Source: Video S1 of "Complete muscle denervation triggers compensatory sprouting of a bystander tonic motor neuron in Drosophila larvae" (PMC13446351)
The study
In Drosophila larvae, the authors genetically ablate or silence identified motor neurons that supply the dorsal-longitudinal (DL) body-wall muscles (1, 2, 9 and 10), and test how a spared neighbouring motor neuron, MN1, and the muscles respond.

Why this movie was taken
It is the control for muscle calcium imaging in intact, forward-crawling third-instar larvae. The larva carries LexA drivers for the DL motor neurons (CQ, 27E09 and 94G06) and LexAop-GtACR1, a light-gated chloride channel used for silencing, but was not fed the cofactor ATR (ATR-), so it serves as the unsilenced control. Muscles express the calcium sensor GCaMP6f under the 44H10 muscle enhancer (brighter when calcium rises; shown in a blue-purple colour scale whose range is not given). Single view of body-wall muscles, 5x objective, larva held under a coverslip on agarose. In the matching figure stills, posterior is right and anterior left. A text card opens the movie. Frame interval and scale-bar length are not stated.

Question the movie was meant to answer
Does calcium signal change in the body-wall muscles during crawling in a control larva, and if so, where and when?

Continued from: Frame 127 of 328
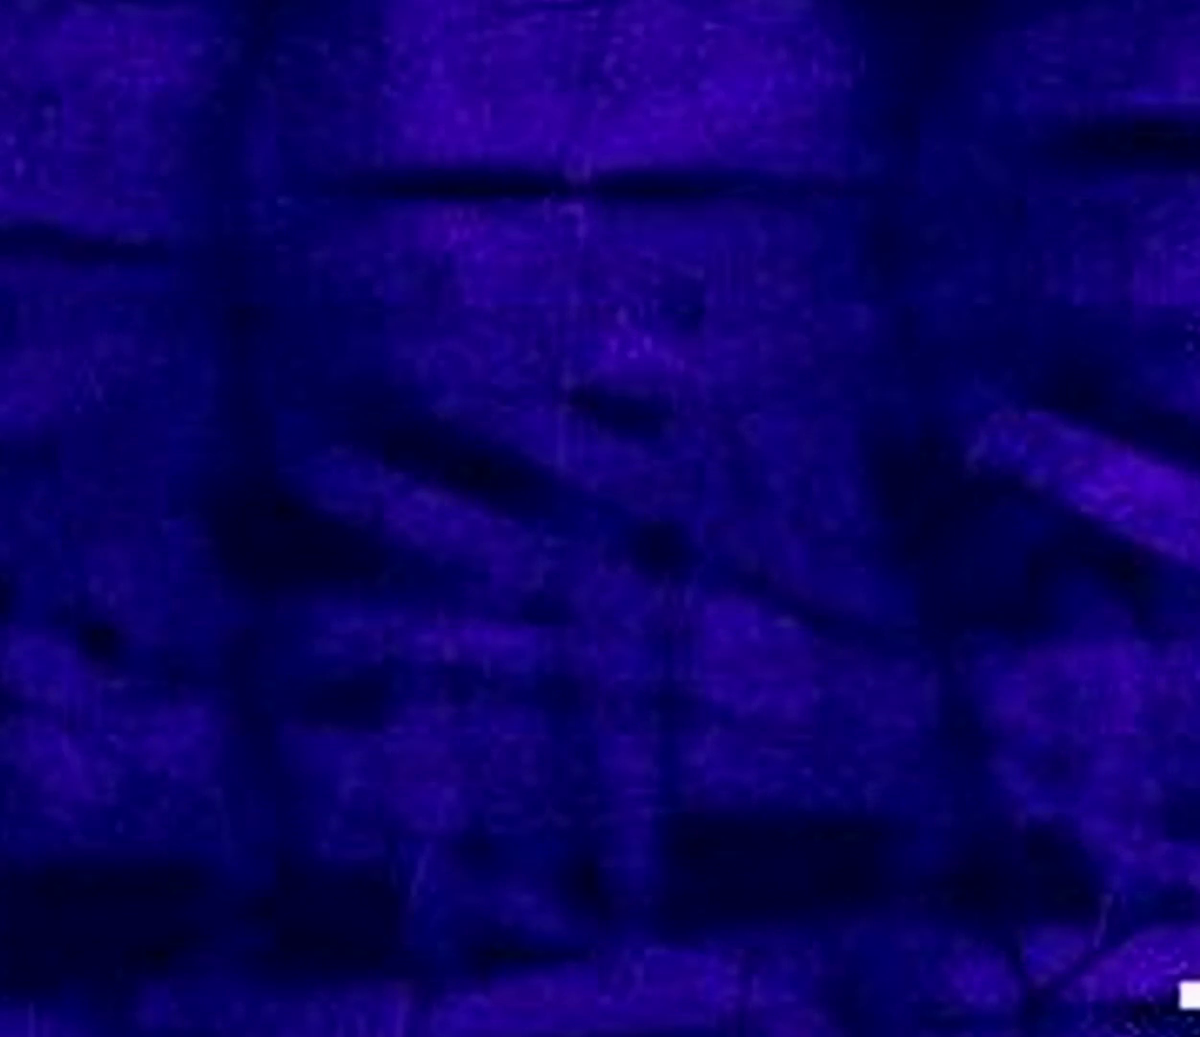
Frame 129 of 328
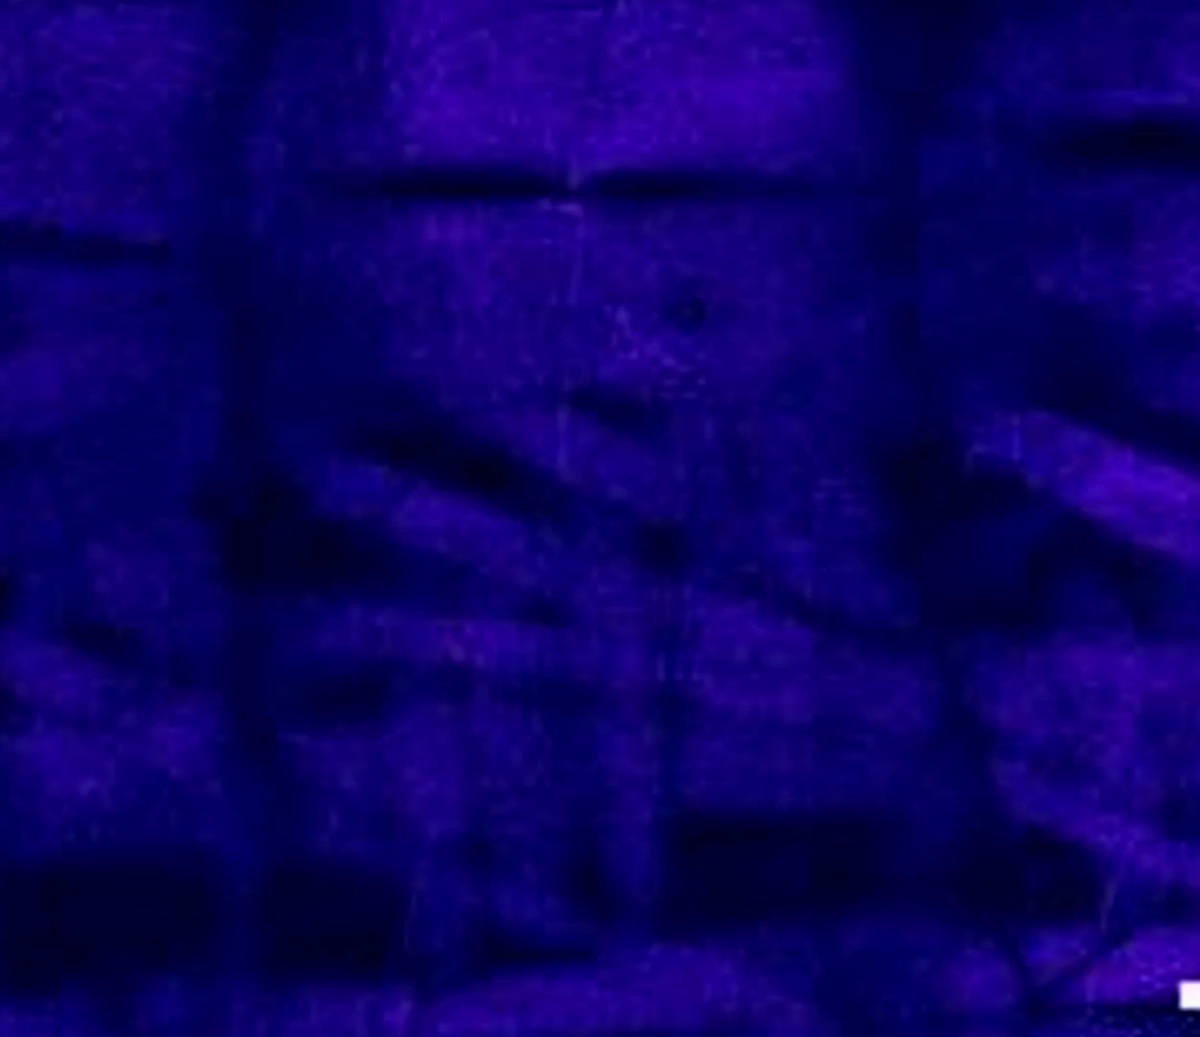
The dorsal-longitudinal muscles remain relaxed: muscles 9 and 10 keep their length between unchanged segment borders, and GCaMP6f shows no rise above the earlier dim level. The crawling wave is therefore not yet visibly engaging this segment.

A new camera image has arrived, so the fine grain differs throughout the field and the cleft between 9 and 10 changes slightly in outline. These changes are too small to call contraction; camera noise, compression and slight tissue movement explain them.

The specks in muscle 10 have rearranged but stay clustered in the same region, with no clear flash. Locally concentrated sensor or a small structure lying over the fibre fits as well as calcium entry at a synapse. The oblique fibre in the neighbouring segment stays brighter without shortening, giving no sign that a wave is arriving from there.

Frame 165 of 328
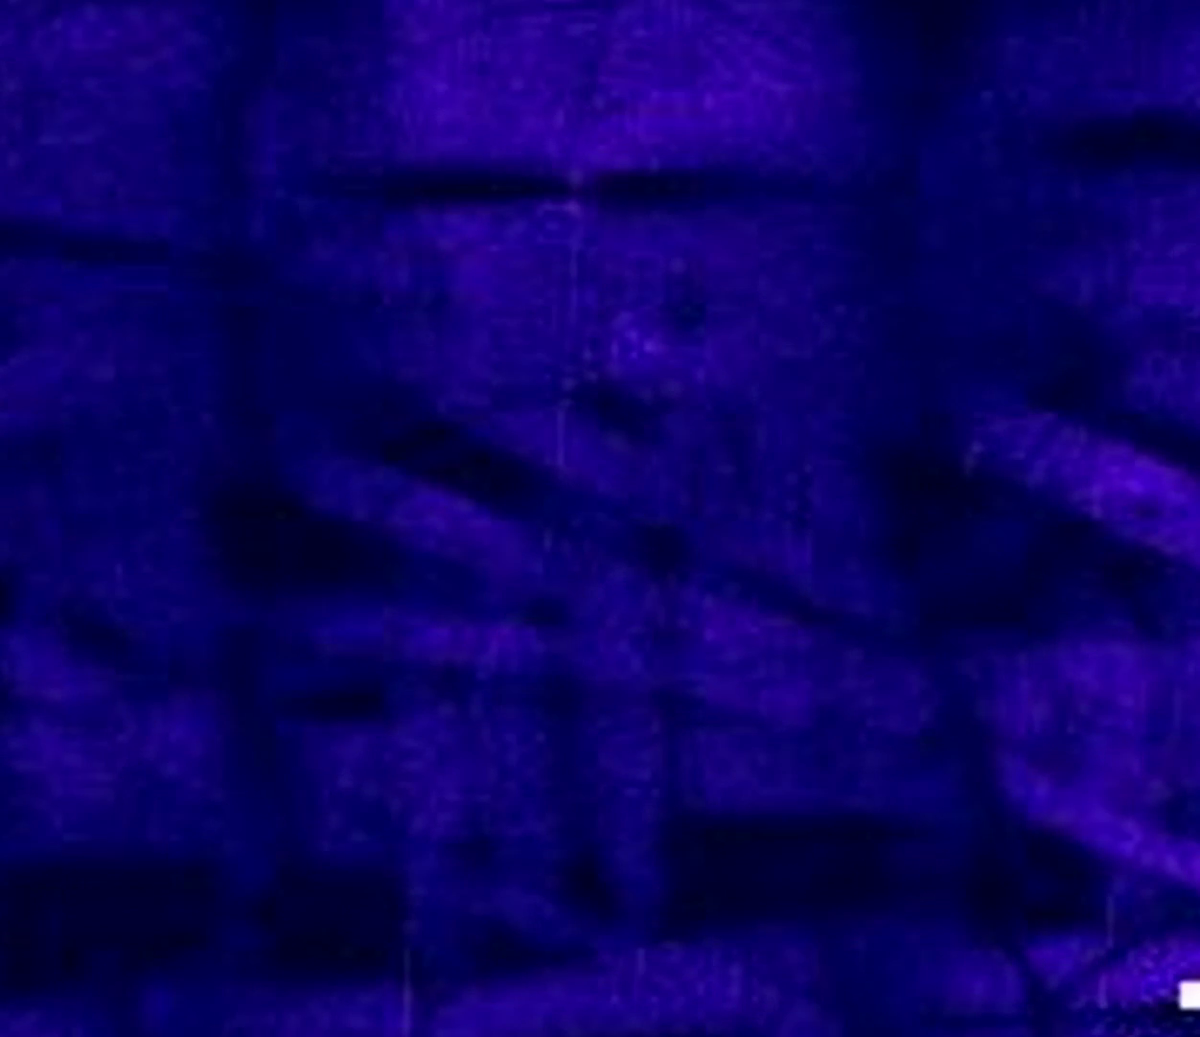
The dorsal-longitudinal muscles stay in their relaxed state, and this time the stillness is informative. The fine grain of GCaMP6f now changes repeatedly while the segment borders and the cleft between muscles 9 and 10 barely move, which strengthens the view that the recording is live. None of the fibres shows a sustained calcium rise or shortening, so the larva is probably between crawling waves here. Their motor neurons need not be silent, since weak or scattered firing might not raise calcium enough to show.

The specks in muscle 10 flicker and rearrange but keep to one patch. Without a clear rise and decay, this fits noise over locally bright material as well as synaptic calcium entry.

In the neighbouring segment, posterior if the orientation matches the figure, a lower oblique fibre ends slightly brighter. A forward wave should come from that side, but the change is close to the flicker and the fibre has not shortened.

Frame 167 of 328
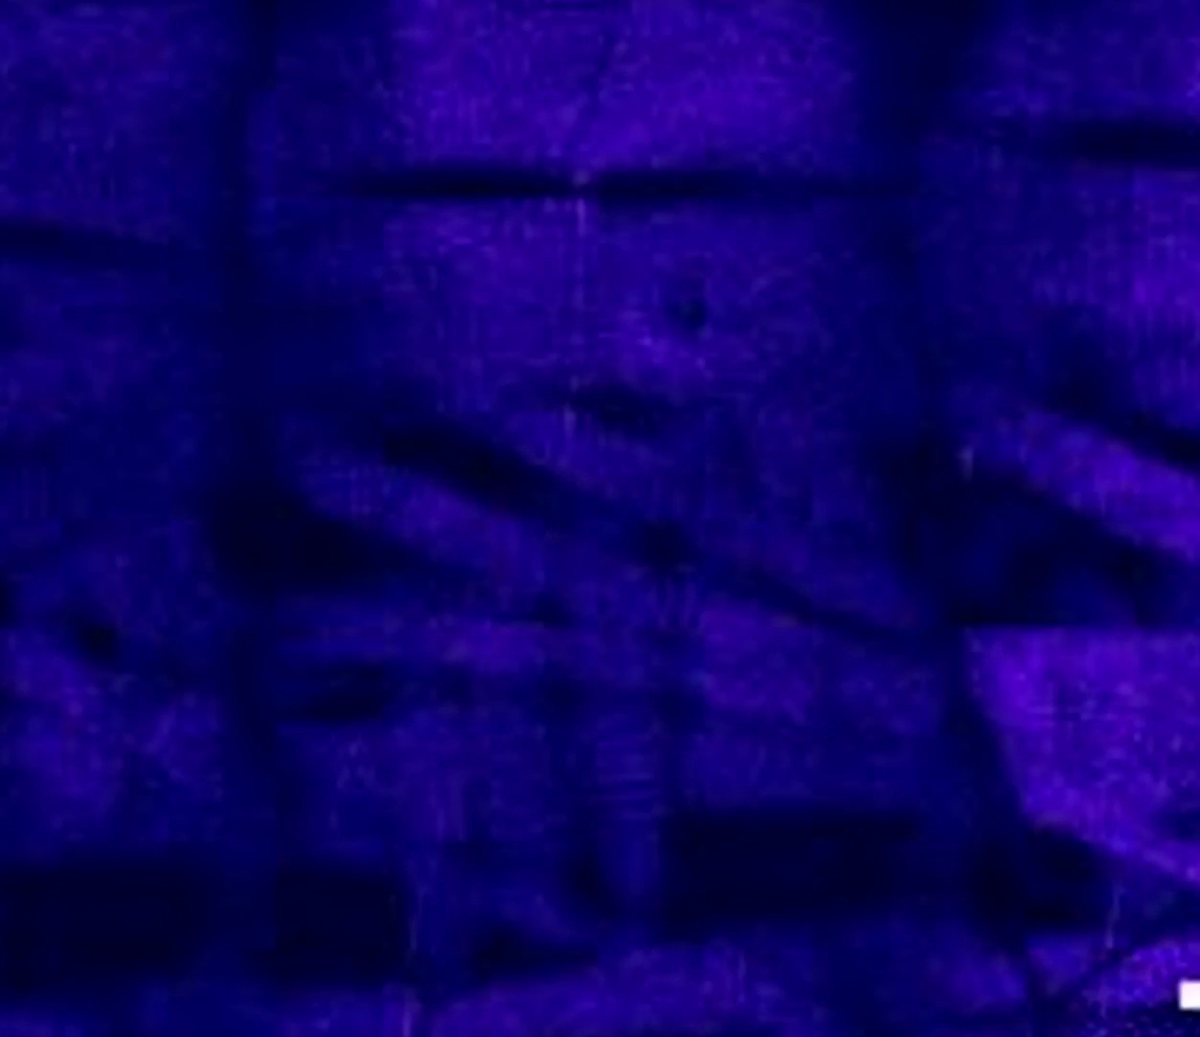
Calcium may be starting to rise in the neighbouring segment, on the side a forward wave should come from if the orientation matches the figure. Just beyond the segment border, GCaMP6f brightens across a broad muscle area below the oblique fibre, and in the same image a dorsal fibre of that segment brightens by a similar proportion. The oblique fibre itself does not change, so this is not a uniform brightening of the segment. Motor neurons there have probably begun to depolarise some fibres before the next segment's, but the area's unusually straight upper edge could partly reflect image re-encoding, so the rise must persist or spread to count as recruitment.

The segment border barely moves, so there is little sign that shortening has concentrated the sensor. Calcium normally precedes force, and stillness fits an early phase.

Muscles 9 and 10 stay dim and extended, so the wave has not visibly reached them. The specks in muscle 10 stand out slightly less against the fibre but keep to their patch, without the rise and decay that local calcium entry would give.

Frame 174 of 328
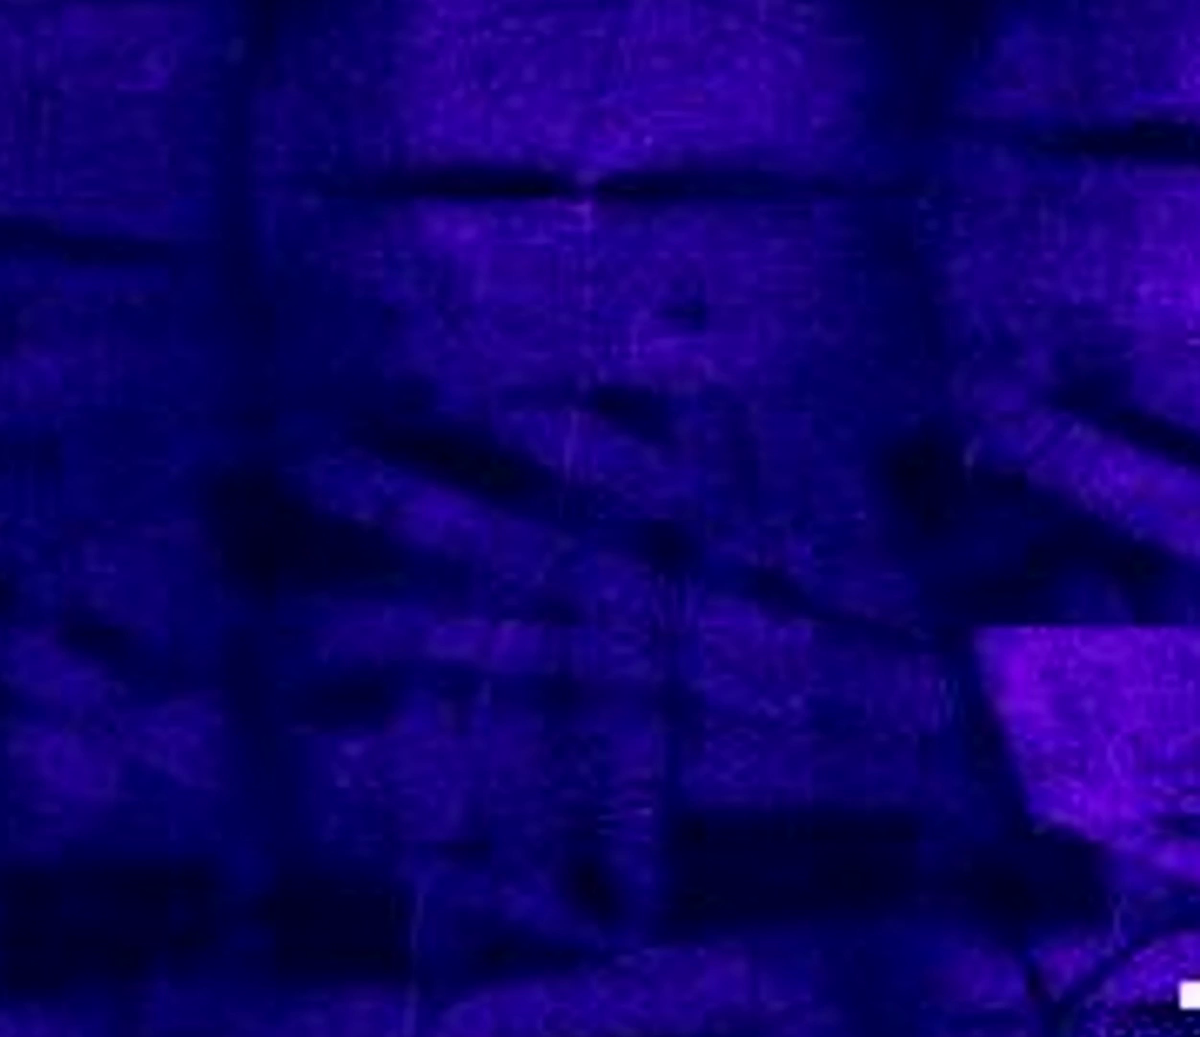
Calcium appears to be rising further in the neighbouring segment, probably because its motor neurons are recruiting more strongly ahead of this segment's. The broad muscle area just beyond the border holds one level, then GCaMP6f steps up, most strongly next to the border. That persistence supports recruitment, although the brief unchanging stretch looks like repeated images, so the step's speed cannot be read as the speed of calcium entry.

The border beside this area shifts slightly toward the brighter segment. If the orientation matches the figure, this could be an early posterior pull as that segment takes up tension, but small whole-body drift fits too. The oblique fibre there does not brighten, so the rise is not uniform. The area's straight upper edge stays fixed while tissue below it moves, so the edge is probably an image artefact and the true extent of the active muscle is uncertain.

Muscles 9 and 10 remain dim and extended: no wave has visibly entered their segment.

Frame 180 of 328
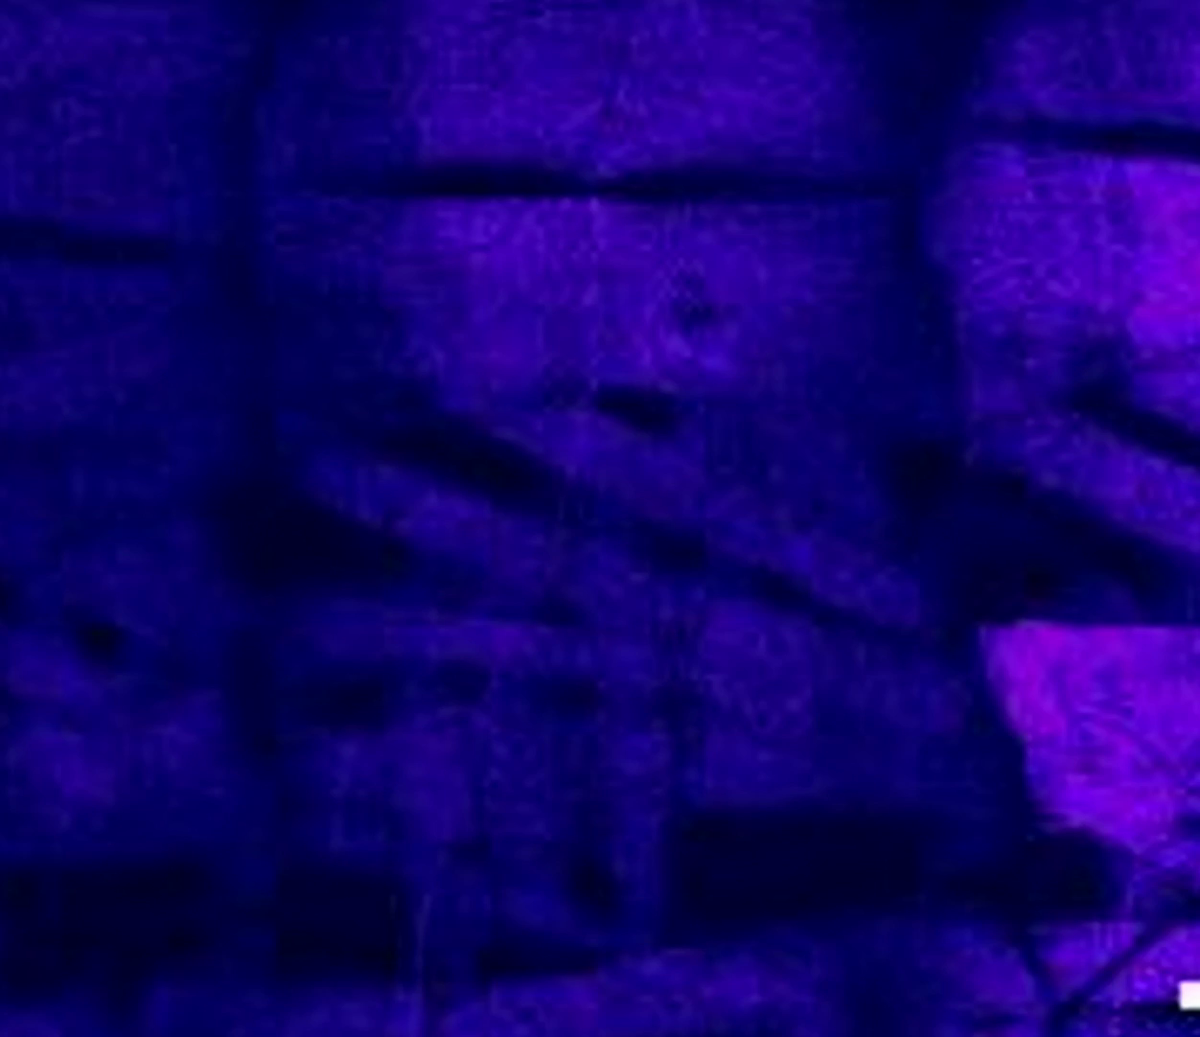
The recruitment in the neighbouring segment is now clear in its dorsal-longitudinal muscles too, strengthening the case for a real crawling wave. GCaMP6f rises strongly in the fibre that repeats the muscle 10 position there, most strongly away from the shared border, while the more ventral area already active brightens further. Both had begun to rise together, so no delay between their motor neurons can be seen. The oblique fibre between them still does not brighten, which argues against a general change in illumination.

That segment's near border and the cleft between muscles 9 and 10 shift slightly toward the brighter side, while the central segment keeps its length. If the orientation matches the figure, this fits a posterior pull by tissue gaining tension, but the active fibres' far ends are out of view, so shortening cannot be confirmed.

In the central segment, muscle 10 brightens modestly through its middle while muscle 9 does not change. The dorsal strip of muscle 10 that lies outside muscle 2's outline brightens too, so muscle 10 itself has probably begun to admit calcium ahead of contraction.

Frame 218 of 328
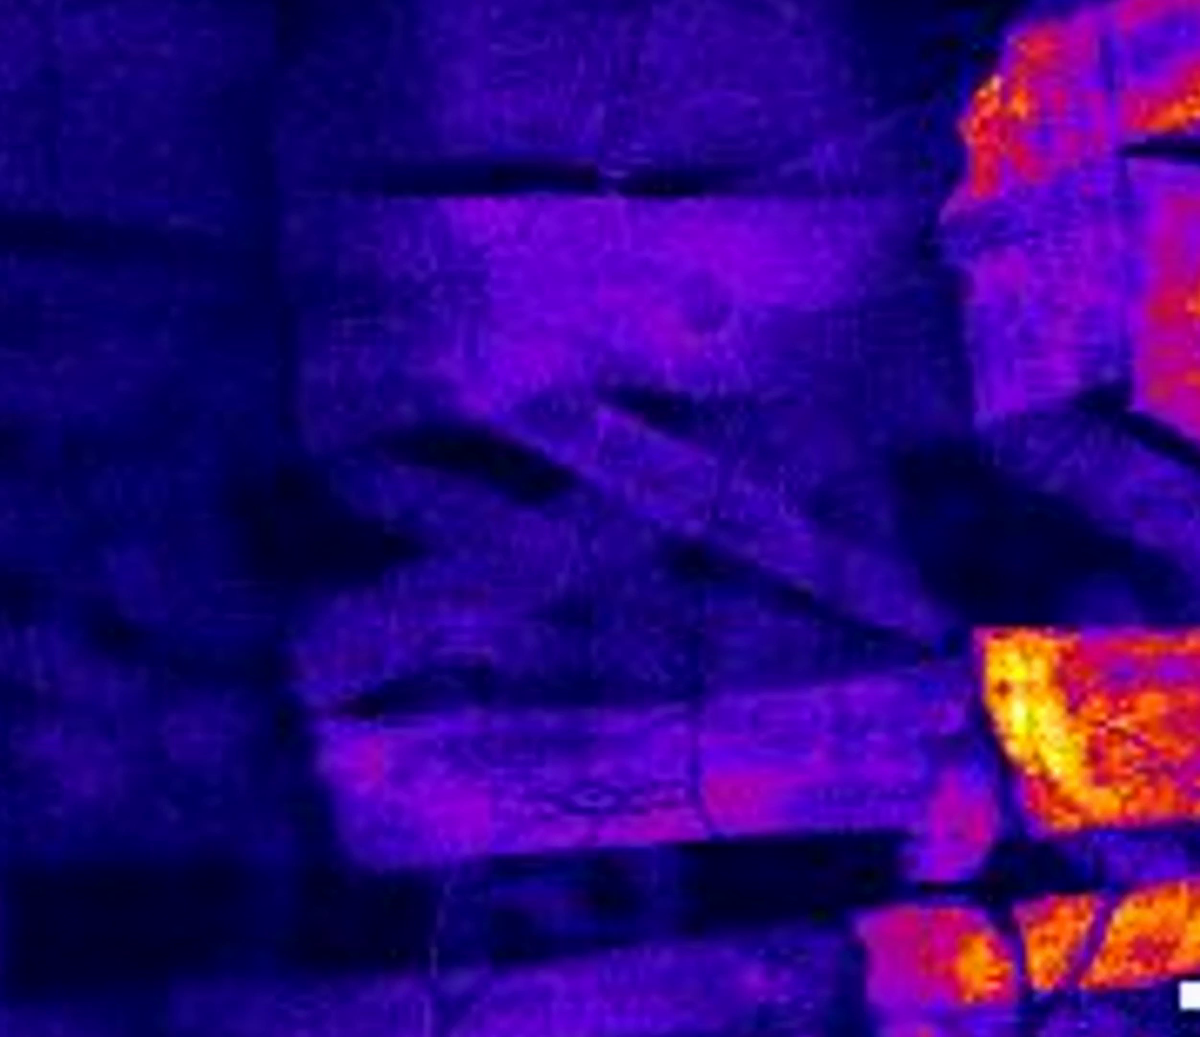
The crawling wave is now crossing the segment border. In the neighbouring segment, GCaMP6f climbs steadily in the lateral longitudinal muscle and peaks beside the border, while the fibre at the muscle 9 position lights up late at its near end. The motor neurons there are probably driving these muscles strongly but not all at once. Shortening may also bunch the sensor at the fibre ends.

In the central segment, muscle 10's signal holds its rise and strengthens. By the end a faint sloping edge crosses the rear of muscle 9's territory where muscle 2 was outlined, so muscle 2 is joining 10 while 9 stays at rest. In younger larvae crawling forward, muscles 2 and 10 are likewise recruited first and 9 next (PMC6994239). A lateral longitudinal fibre, probably muscle 4, then brightens abruptly along its length. The next segment along remains dark, so activity spreads in one direction, forward if the orientation matches the figure.

Both borders and the cleft between 9 and 10 are carried back by about 3% of a segment length, with no change in the central segment's length. This fits a backward pull by contracting segments behind rather than shortening here.

